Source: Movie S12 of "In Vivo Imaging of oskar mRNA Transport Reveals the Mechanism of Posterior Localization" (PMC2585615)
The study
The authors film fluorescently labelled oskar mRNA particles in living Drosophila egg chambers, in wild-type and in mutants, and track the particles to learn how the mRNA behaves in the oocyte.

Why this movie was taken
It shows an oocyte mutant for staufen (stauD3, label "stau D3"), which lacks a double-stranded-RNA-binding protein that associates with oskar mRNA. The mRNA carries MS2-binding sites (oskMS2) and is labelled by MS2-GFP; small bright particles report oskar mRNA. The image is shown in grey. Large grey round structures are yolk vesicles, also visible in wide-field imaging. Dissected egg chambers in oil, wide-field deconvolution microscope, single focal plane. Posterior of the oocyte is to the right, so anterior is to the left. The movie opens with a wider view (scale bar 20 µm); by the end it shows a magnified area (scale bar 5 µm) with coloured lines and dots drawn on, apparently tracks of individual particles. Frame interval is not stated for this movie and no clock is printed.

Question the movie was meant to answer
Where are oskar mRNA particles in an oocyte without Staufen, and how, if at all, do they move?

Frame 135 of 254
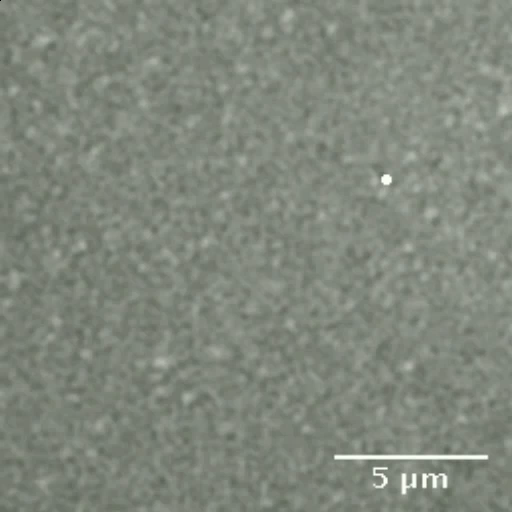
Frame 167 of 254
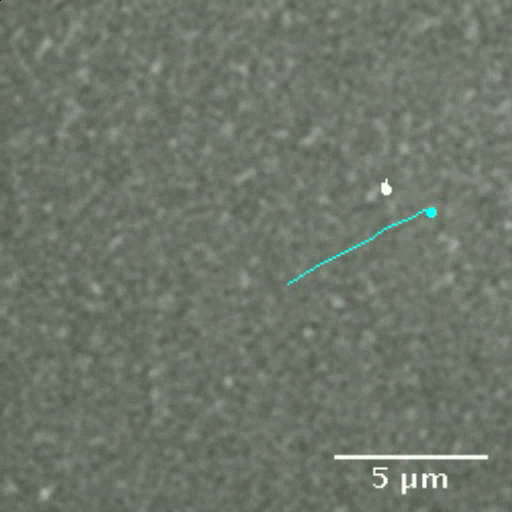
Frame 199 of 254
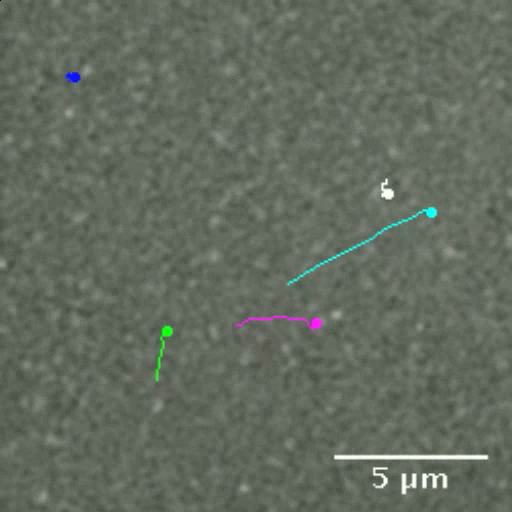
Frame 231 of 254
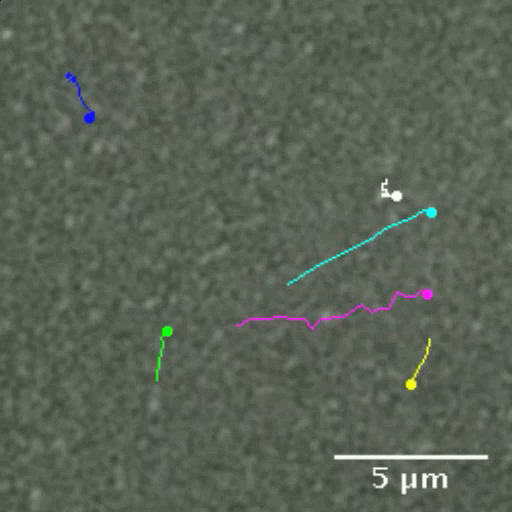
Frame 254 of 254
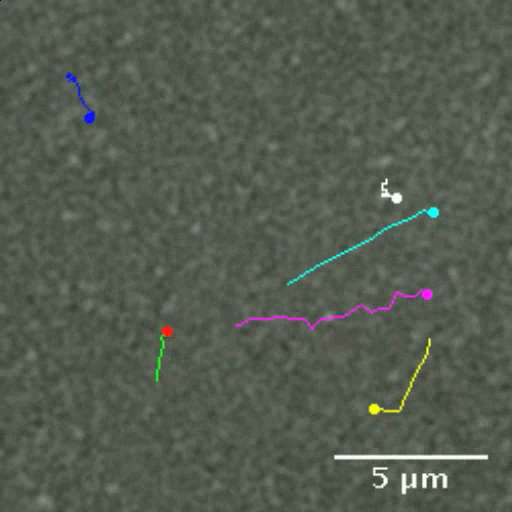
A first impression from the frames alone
The last two tracks may be one oskar particle that ran posteriorly, paused, then left crosswise and anteriorly. Seen: the second posterior track stops by about frame 217, and my notes put its rest at about a dozen frames before the particle fades. The crosswise track starts just before frame 231 at nearly the same anterior-posterior position, about 1.5 µm away. Its first segment runs almost straight across the axis, so extended backward it points at the resting place. The gap equals only a few frame steps at the new track's speed. Inference: one particle may have paused, then switched motor or microtubule, with the link broken by brief defocus. That would be a direct case of oskar RNA without Staufen reversing its posterior progress, which could help explain the anterior pool. Two unrelated particles remain possible.

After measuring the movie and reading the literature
Did one oskar particle pause then turn?
In one fly egg without Staufen, an oskar RNA speck that had run towards the rear rested and vanished just as another speck started moving nearby; it could be one speck changing course, but such coincidences are common in this crowded, noisy film and the link is not shown.

The test that matters, a speck seen crossing the gap, does not come out clearly. The claim that one oskar particle ran posteriorly, paused and turned is therefore unproven. It rests on 1 pair among 5 moving tracks in 1 staufen oocyte.

What is seen: the posterior (magenta) run covers about 6.2 µm and ends at frame 214. The crosswise (yellow) run begins 1.5 µm away at 228 and ends 1.8 µm further anterior. Drawn dots sit about half a micrometre off the specks, so I measured the unannotated opening clip. It matches the enlarged clip at every time point, once the enlarged view is flipped top to bottom. There, a speck rests near the end of the magenta run until 226 and drops to background level at 227. The crosswise speck is detected from 228 and not nearby before.

For one particle: this timing, and a faint midpoint spot at 227 that is the highest there in 60 frames. Against it: the spot is only 9th in all 120 frames, 21% of random windows score as high, and 3 of 24 other directions score higher. A spot of 3.3 SD lies 0.5 µm from the resting place at 228, so the rested speck may not have left. The required jump is faster than the run that follows.

I then tested coincidence. Of random starts, 5%, 13% or 38% have a resting speck vanishing as close in space and time, depending on detector strictness; with 5 starts, one such match is unsurprising. Of 44 strict vanishings, 9 have a new speck equally near two frames later. My first estimate was too low. In favour, yellow is the only one of 5 starts to match under the two stricter rules.

Nor is the pattern peculiar to staufen. Wild-type S3 has two comparable end-and-start pairs, 0.64 and 0.7 µm apart, also of unproven identity. One track there, drawn as one particle, turns by more than 90° (by eye).

The paper already models transport as a random walk of runs in many directions and reports an unchanged posterior bias without Staufen. Figure 3F', apparently this oocyte, marks only a posterior-going track. A turn of 120-140° does not contradict its statement on 180° reversals. The nearest later work, PMC10202831, shows lost plus-end bias in staufen RNAi extracts.

Verdict: two unrelated particles about 55%, one redirected particle about 35%, tracking noise 10%. Motor switching and any contribution to the anterior pool are untested.

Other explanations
1. One particle that paused about 12 frames and left on a second run, about 35%. For: timing; midpoint highest of 60 frames at 227; no earlier crosswise speck. Against: all the points above; brightness does not discriminate. Even if true, the turn is about 120-140°, and its end is still about 4 µm posterior of its beginning. Motor or microtubule switching is untested, since polarity is not visible. 
2. Crosswise track partly hand-linked through noise, about 10%. For: weak at 232-236. Against: moving-stack p=0.0025 and 4.4 SD at its later rest. 
3. Drift or splice: not supported, as the two clips register frame by frame and the resting speck near (330,325) stays put.

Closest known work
PMC2585615 (opened; source): nearest. Same: runs in many directions, also in stau. Differs: tracks are counted separately and not linked; no 180° reversal reported. 
PMC10202831 (opened, passages): in stau RNAi extracts the 2:1 plus-end bias is lost and minus-end runs are longer and faster. Same idea at population level with known polarity; no single run-pause-redirect in the passages I read. 
PMC5286366 (opened, passages): bidirectional random walks by dynein mentioned; motile and resting oskar RNPs ex vivo. 
PMC3823658 (opened): nothing on reversals in the hits. 
PMC10662051, PMC5125753, PMC8046350: abstracts only. 
Left as new: at most one unproven redirected particle.

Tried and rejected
Unflipped registration failed; a vertical flip worked. First chance estimate of 0.04 replaced by random-start tests at three detector settings. Same test on the other 4 moving-track starts: 0 of 4 match under strict and mid 3-frame rules, 2 of 4 under the loose rule. Wild-type S3: bright spots stay near the ended particle after its neighbour starts, but a brightness step and overlay make identity ambiguous. Cannot be run: 3D focus tracking, microtubule polarity, speeds in seconds (frame interval not given), run-pause-turn counts in many stau oocytes.

